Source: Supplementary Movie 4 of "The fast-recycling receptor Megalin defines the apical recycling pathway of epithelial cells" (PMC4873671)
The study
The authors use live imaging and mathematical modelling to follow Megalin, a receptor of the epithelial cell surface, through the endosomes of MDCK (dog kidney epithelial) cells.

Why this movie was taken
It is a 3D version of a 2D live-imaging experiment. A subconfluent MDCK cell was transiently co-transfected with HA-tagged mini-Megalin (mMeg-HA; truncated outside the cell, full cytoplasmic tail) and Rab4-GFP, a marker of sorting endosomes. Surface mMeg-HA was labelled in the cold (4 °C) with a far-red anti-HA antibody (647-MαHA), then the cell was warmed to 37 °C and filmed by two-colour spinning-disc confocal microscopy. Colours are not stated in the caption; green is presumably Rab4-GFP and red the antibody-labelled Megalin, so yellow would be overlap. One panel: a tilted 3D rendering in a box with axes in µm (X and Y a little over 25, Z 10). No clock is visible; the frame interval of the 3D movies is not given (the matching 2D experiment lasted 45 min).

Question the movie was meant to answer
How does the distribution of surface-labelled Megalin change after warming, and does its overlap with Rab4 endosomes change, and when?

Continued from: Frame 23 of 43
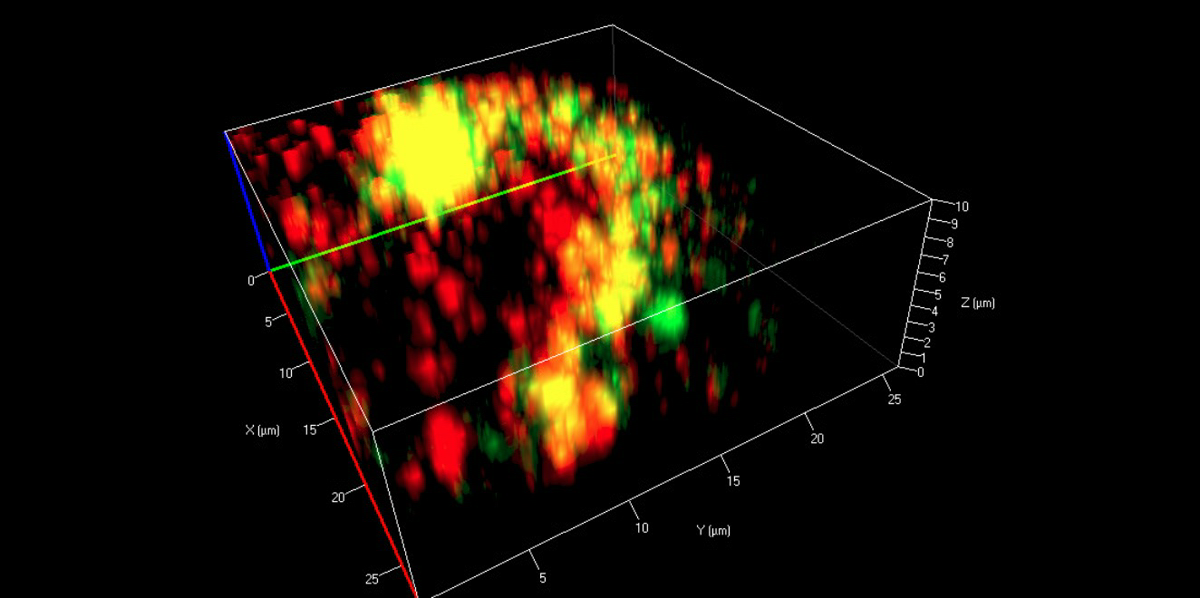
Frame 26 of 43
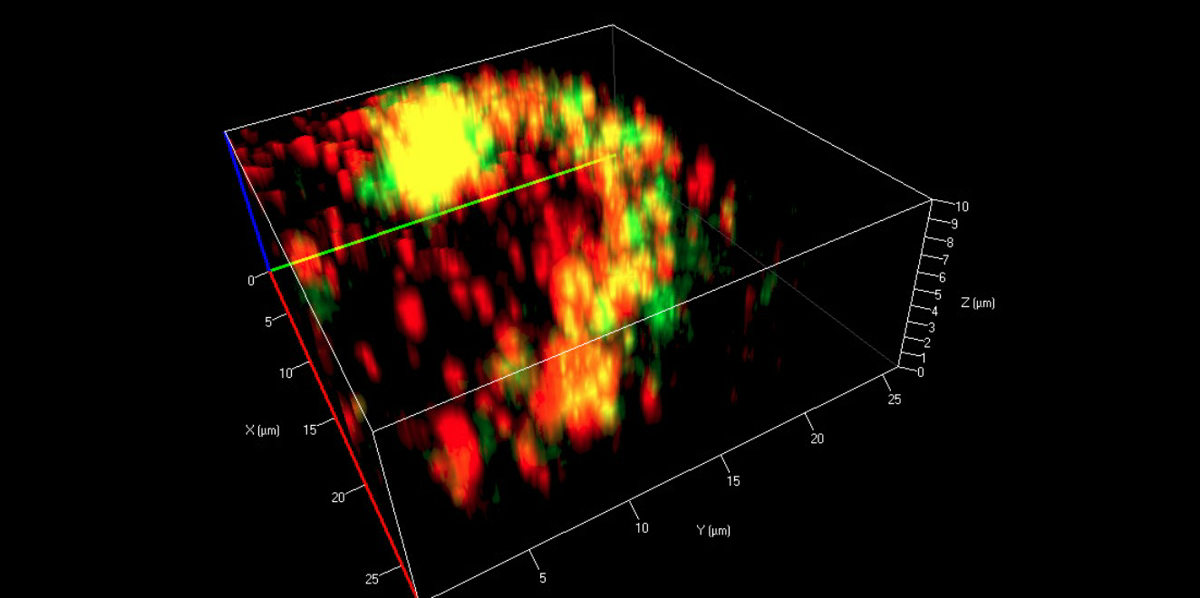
The sorting endosomes are probably exchanging or shedding membrane: the strongly overlapping body in the lower group loses its Rab4-bright core as Megalin-dominated mixed membrane spreads through the group, which closes up against the flank. Small mixed clumps then lie apart from it, beside the probable nucleus and on the group's outer side. Fission of cargo-bearing carriers could produce them, as could newly arriving endosomes. Falling Rab4 relative to Megalin might mean Rab4 is leaving the membrane, but regrouping would look similar, and Rab4-GFP is also dimming across the cell, probably by bleaching.

The neighbouring Megalin-rich clump regains partial overlap in its outer part, so its association with Rab4 is intermittent rather than ended. The compact Rab4-only structure outside the flank spreads toward it and dims, perhaps by joining loaded endosomes, though it still carries little Megalin.

The large mass is rounded, but its doubly bright core keeps its reduced size, about a quarter smaller than at its peak around frame 19. Megalin there stays bright while Rab4 weakens, so bleaching is a likelier cause than export of Megalin; Rab4-rich membrane borders the core. Megalin puncta over the probable nucleus keep rearranging, mostly without Rab4.

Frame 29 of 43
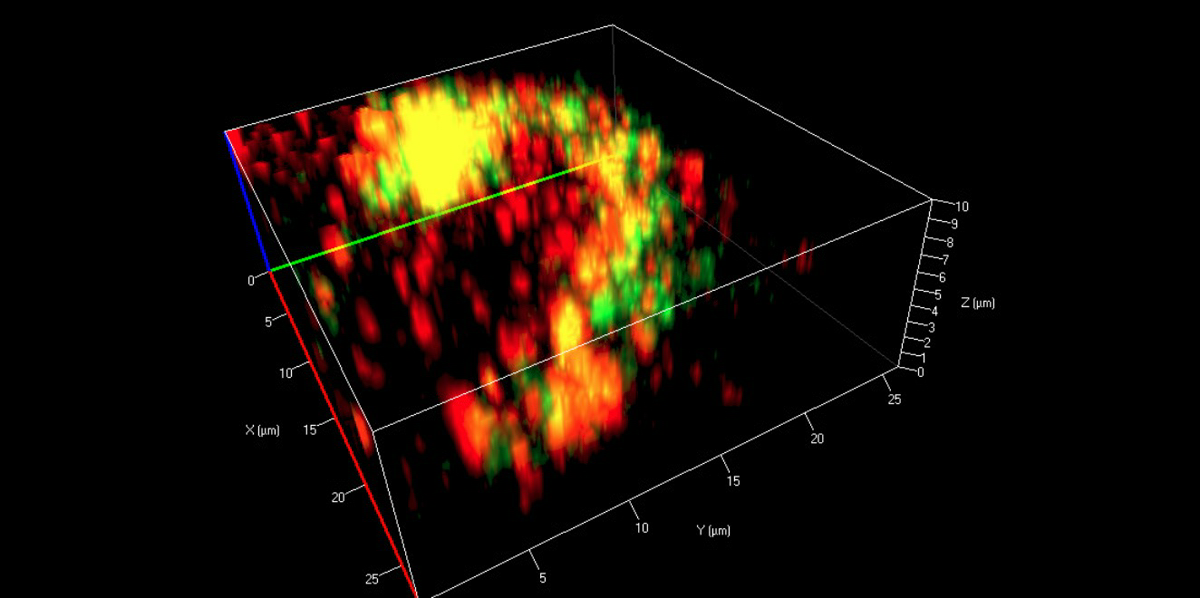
The sorting endosomes are probably still trading membrane and cargo, with no clear net shift toward or away from Rab4. The neighbouring Megalin-rich clump now keeps overlap on the side facing the lower group, draws closer, and has Rab4 membrane in the gap. Its Rab4 contact is lasting longer this time, which fits tethering or partial fusion, while its outer side remains mostly Megalin. The mixed clump beside the probable nucleus instead resolves into adjoining Megalin-rich and Rab4-rich parts. Sorting into separate domains, fission or simple separation could each do this.

The lower group stays Megalin-dominated, and a compact, strongly overlapping body now sits between it and the flank, next to a Rab4-rich patch that still carries little Megalin. Over the probable nucleus, one Rab4-free Megalin punctum barely moves while others rearrange, so this population probably mixes stationary structures, perhaps at the surface, with mobile carriers. The large mass keeps nearly the same doubly bright core, which gives no sign of further net loading or export there, though saturation would hide a modest change.

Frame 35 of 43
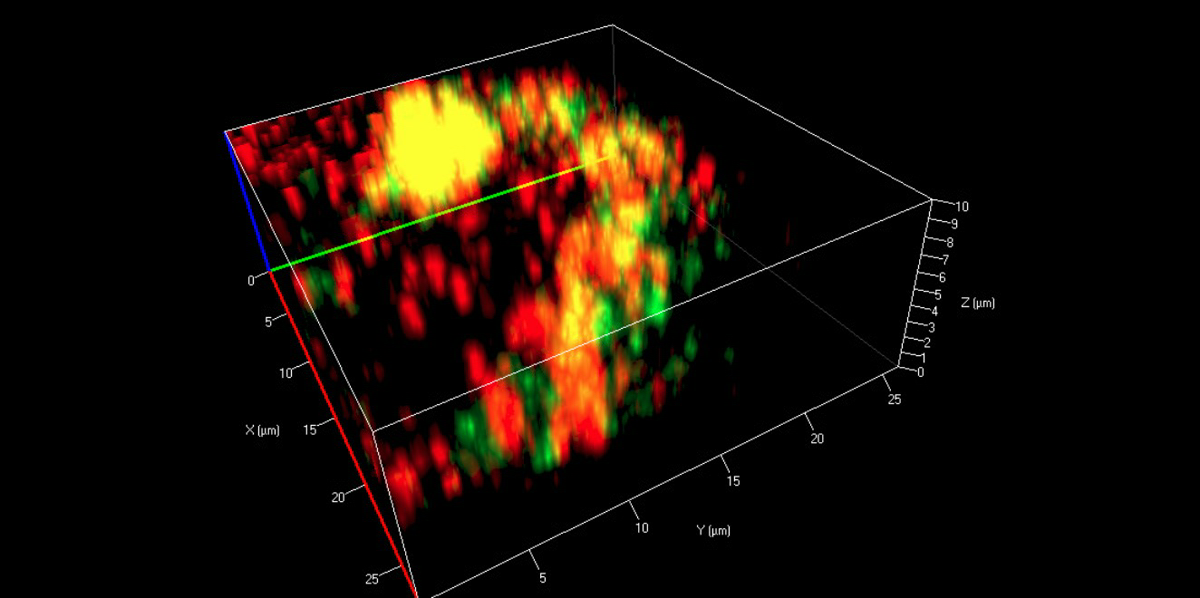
The flank and lower sorting endosomes are probably linked more stably now: overlapping membrane forms a continuous column between them and stays joined, unlike the earlier groupings that soon split. Alignment along microtubules with tethering or fusion would fit. Rab4 relative to Megalin still fluctuates within it, first rising in the lower group and then falling until Megalin dominates there again, so joining has not brought a steady gain of Rab4.

The neighbouring Megalin-rich clump loses most of its overlap, regains it, and ends flanked on both sides by Rab4-rich membrane that carries little Megalin. My suggestion of longer-lasting Rab4 contact was therefore premature; closeness here still does not ensure mixing.

Megalin puncta appear beyond this clump, where the cell runs on past the imaged volume; they may be carriers or surface clusters entering from the unseen part, or regrouped receptor. Over the probable nucleus, one Rab4-free punctum stays nearly still, supporting a tethered or surface-bound subset. The large mass changes little and remains saturated, and outer flank Rab4 structures remain Megalin-poor.

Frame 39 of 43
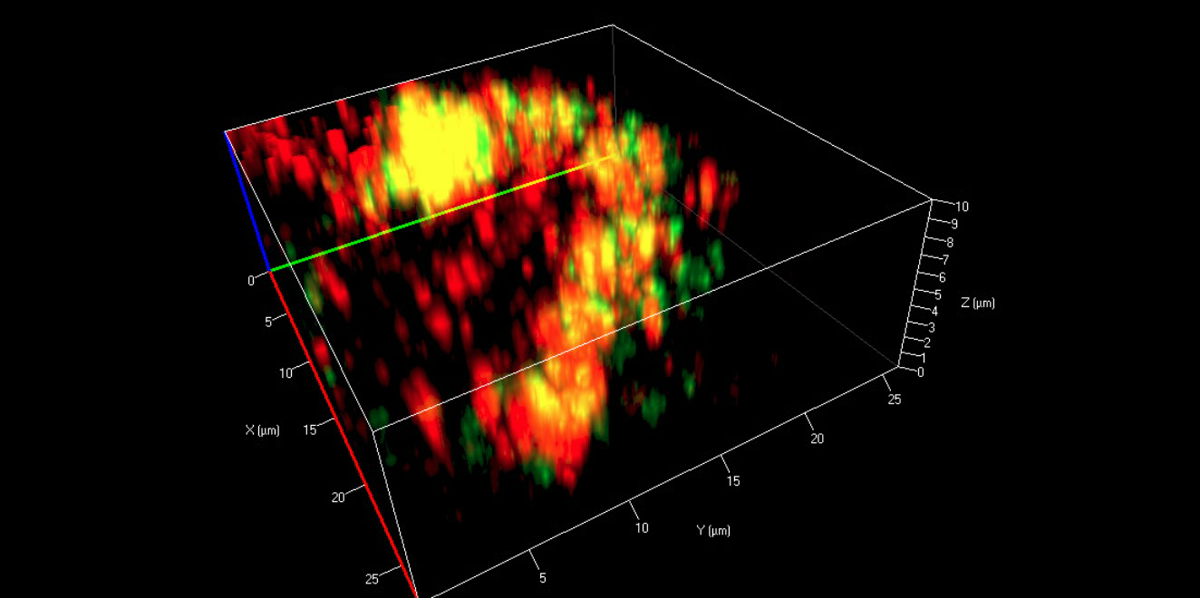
The lower sorting endosomes are probably taking in neighbouring Megalin-rich membrane. The Megalin-rich clump, which ended the last interval flanked by Rab4 membrane, loses its gap as mixed membrane fills it, and then stays against the group. Inside the group, overlap first forms a narrow streak, spreads, and gathers into a bright core with Megalin-dominated margins. Fusion followed by sorting into domains would fit, but so would close packing.

Higher in the column, a Megalin-rich lobe facing the probable nucleus becomes strongly overlapping, then partly Megalin-dominated again, so the mixing remains reversible. The column narrows between its upper and middle bodies but stays nearly continuous, supporting a lasting link. Rab4-only membrane beside it shrinks, while some farther out stays Megalin-poor.

Megalin puncta at the border of the imaged volume disappear, perhaps by moving out of it or dispersing at the surface. Those over the probable nucleus rearrange without Rab4, so the still punctum I described was not a lasting feature. The doubly bright core of the large mass shrinks by about 15%, to the smallest since it filled, with Rab4 continuing to dim there, so this probably reflects bleaching more than loss of Megalin.

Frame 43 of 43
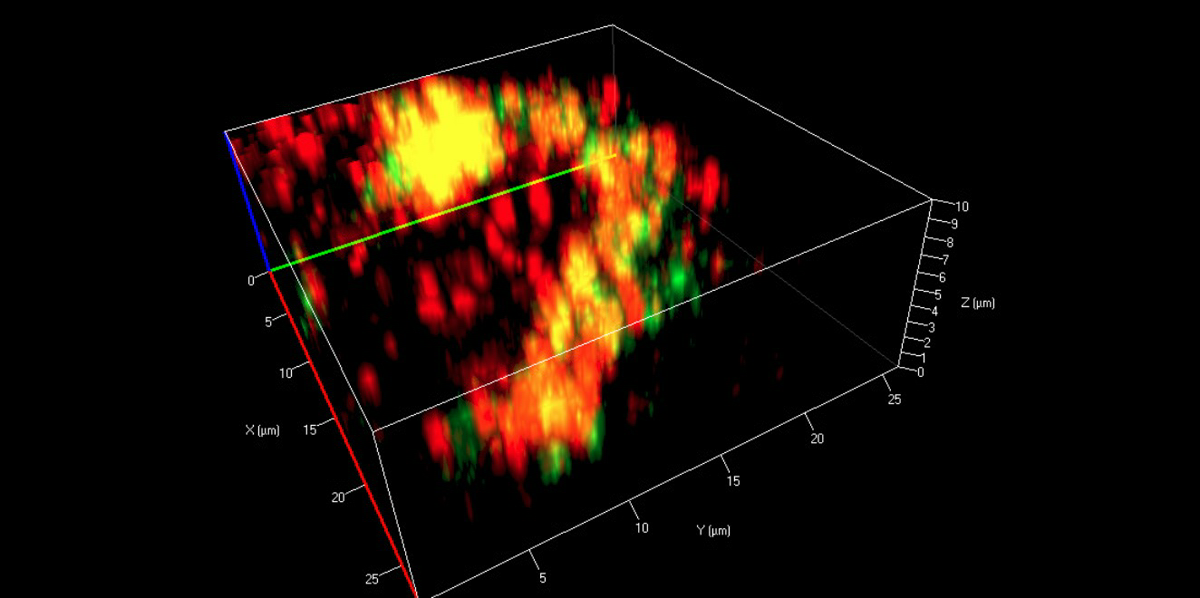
The Megalin cohort is probably near a dynamic balance with the Rab4 sorting endosomes about 43 minutes into filming, where cargo exchange continues without clear further loading. The lower group loses most of its bright overlapping core, becoming more evenly mixed and Megalin-dominated with a small core and Rab4 at its margin. Meanwhile the column's upper bodies brighten, narrow and rearrange but stay linked to it. Fusion and fission along microtubules, or reshuffling of packed endosomes, would fit.

Entry into shared membrane remains selective. A separate Megalin clump near the lower group disappears from its place, and one then lies against a Rab4-rich patch without mixing, possibly the same clump moved. Megalin puncta over the probable nucleus join and separate without Rab4. Scattered Rab4 structures toward the cell edge disappear, perhaps by moving inward or bleaching, while one near the column persists, Megalin-poor.

The large mass fluctuates without net growth. Overall, the overlap gain was concentrated in roughly the first 10 minutes, and most of the Rab4 area in this view has carried Megalin since. The share of Megalin lying on Rab4 drifts down later, but Rab4-GFP signal has fallen to about half, and the decline in the single-plane recording largely disappears when that dimming is allowed for. That fits continuing entry and recycling, though this movie cannot measure either flux.

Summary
Megalin is a recycling endocytic receptor, and Rab4 marks sorting endosomes that can return cargo to the surface. In this warmed MDCK cell, the antibody-tagged cohort starts as a broad, punctate sheet largely apart from Rab4 (frame 1). By frame 4 it is breaking into brighter clusters and overlap is spreading through the Rab4 masses. By frame 11 the sheet has thinned to separate puncta around a dark, almost certainly nuclear, zone, and the large Rab4 mass is heavily loaded. Clathrin-mediated uptake and delivery into sorting endosomes is the likeliest cause, though surface clustering may add to it.

From about frames 13 to 29, flank and lower endosomes regroup, mix and separate without a clear net trend. By frame 35 they form a column beside the nucleus, which persists to frame 43. Tethering, fusion and fission would fit, but single endosomes are not resolved. Some Megalin stays free of Rab4 throughout. The movie shows no clock, but its frame-to-frame changes match the paper's clocked single-plane recording (Supplementary Movie 1), so it is the same cell at about 1 minute per frame. Frame 6 repeats frame 5 and one time point is skipped near frame 23. Frames 4, 11, 21 and 43 are then about 3, 9, 19 and 43 minutes after filming began.

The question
Surface-labelled Megalin changes from a sheet into discrete clusters concentrated with Rab4 membranes. Overlap rises within the first minute or two and most of the gain is complete by about 9 minutes. In this tilted view, Rab4 area carrying Megalin rises from about 50% (frame 1) to 69% (frame 4) and about 80% (frame 11), then stays at 80 to 90%. In the single plane, where labels at different depths are better separated, the starting value is only 8%, so real delivery is large. Megalin lying on Rab4 there rises from about a third to about 70% by 4 minutes. It then falls to about 55%, but stays near 65 to 70% once Rab4-GFP dimming is allowed for. This fits rapid entry followed by a near-balance of arrival and exit, but that balance is inferred.

The companion 3D movies of other cells support an order. Megalin fills a compact transferrin-receptor compartment mainly after about frame 9, and Rab11 compartments mainly after about frame 15, whereas the Rab4 mass is already loading by frame 2. If their frame intervals are similar, the cohort reaches sorting endosomes first and recycling endosomes later. Those overlaps are projections of single cells. The large mass is saturated, and this movie cannot separate recycling from retention, or prove that every Rab4-free cluster is inside the cell.

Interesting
1. Some outer-flank Rab4 structures stay Megalin-poor while neighbours load (frames 11, 18, 29 and 43). Rab4 endosomes may differ in cargo access, or these may already have emptied. I am moderately sure of the pattern, not its cause. Super-resolution tracking with transferrin and Rab5 or Rab11 would test this.

2. Rab4 and Megalin both gather toward the nucleus, and the broad flank becomes a narrower column (frame 1 versus 43). In the single plane, Megalin's mean distance from the nuclear edge roughly halves, mostly within the first 8 minutes, and Rab4's falls by about a quarter more gradually. Endosomes may move inward along microtubules; in other work ARH couples Megalin endosomes to dynein [PMC4194038]. Confidence is moderate for Megalin and lower for Rab4, whose signal falls to about half, so dim outer structures may vanish by bleaching; cell-shape change could also contribute. Nocodazole, dynein inhibition and an unlabelled warmed control would help.

3. Rab4-free Megalin puncta persist over the nucleus to the end. They must lie above or below it, because the nuclear void stays empty in the single plane. The companion movies also keep a Megalin-rich layer at the top of the cell throughout, so surface or subapical receptor is likely; early endosomes, recycling carriers or receptor clustered by the bivalent antibody remain possible. I am confident they persist, but not of their identity. Acid stripping, a nuclear dye, Rab5 and Rab11 markers, and monovalent Fab labelling would distinguish these.

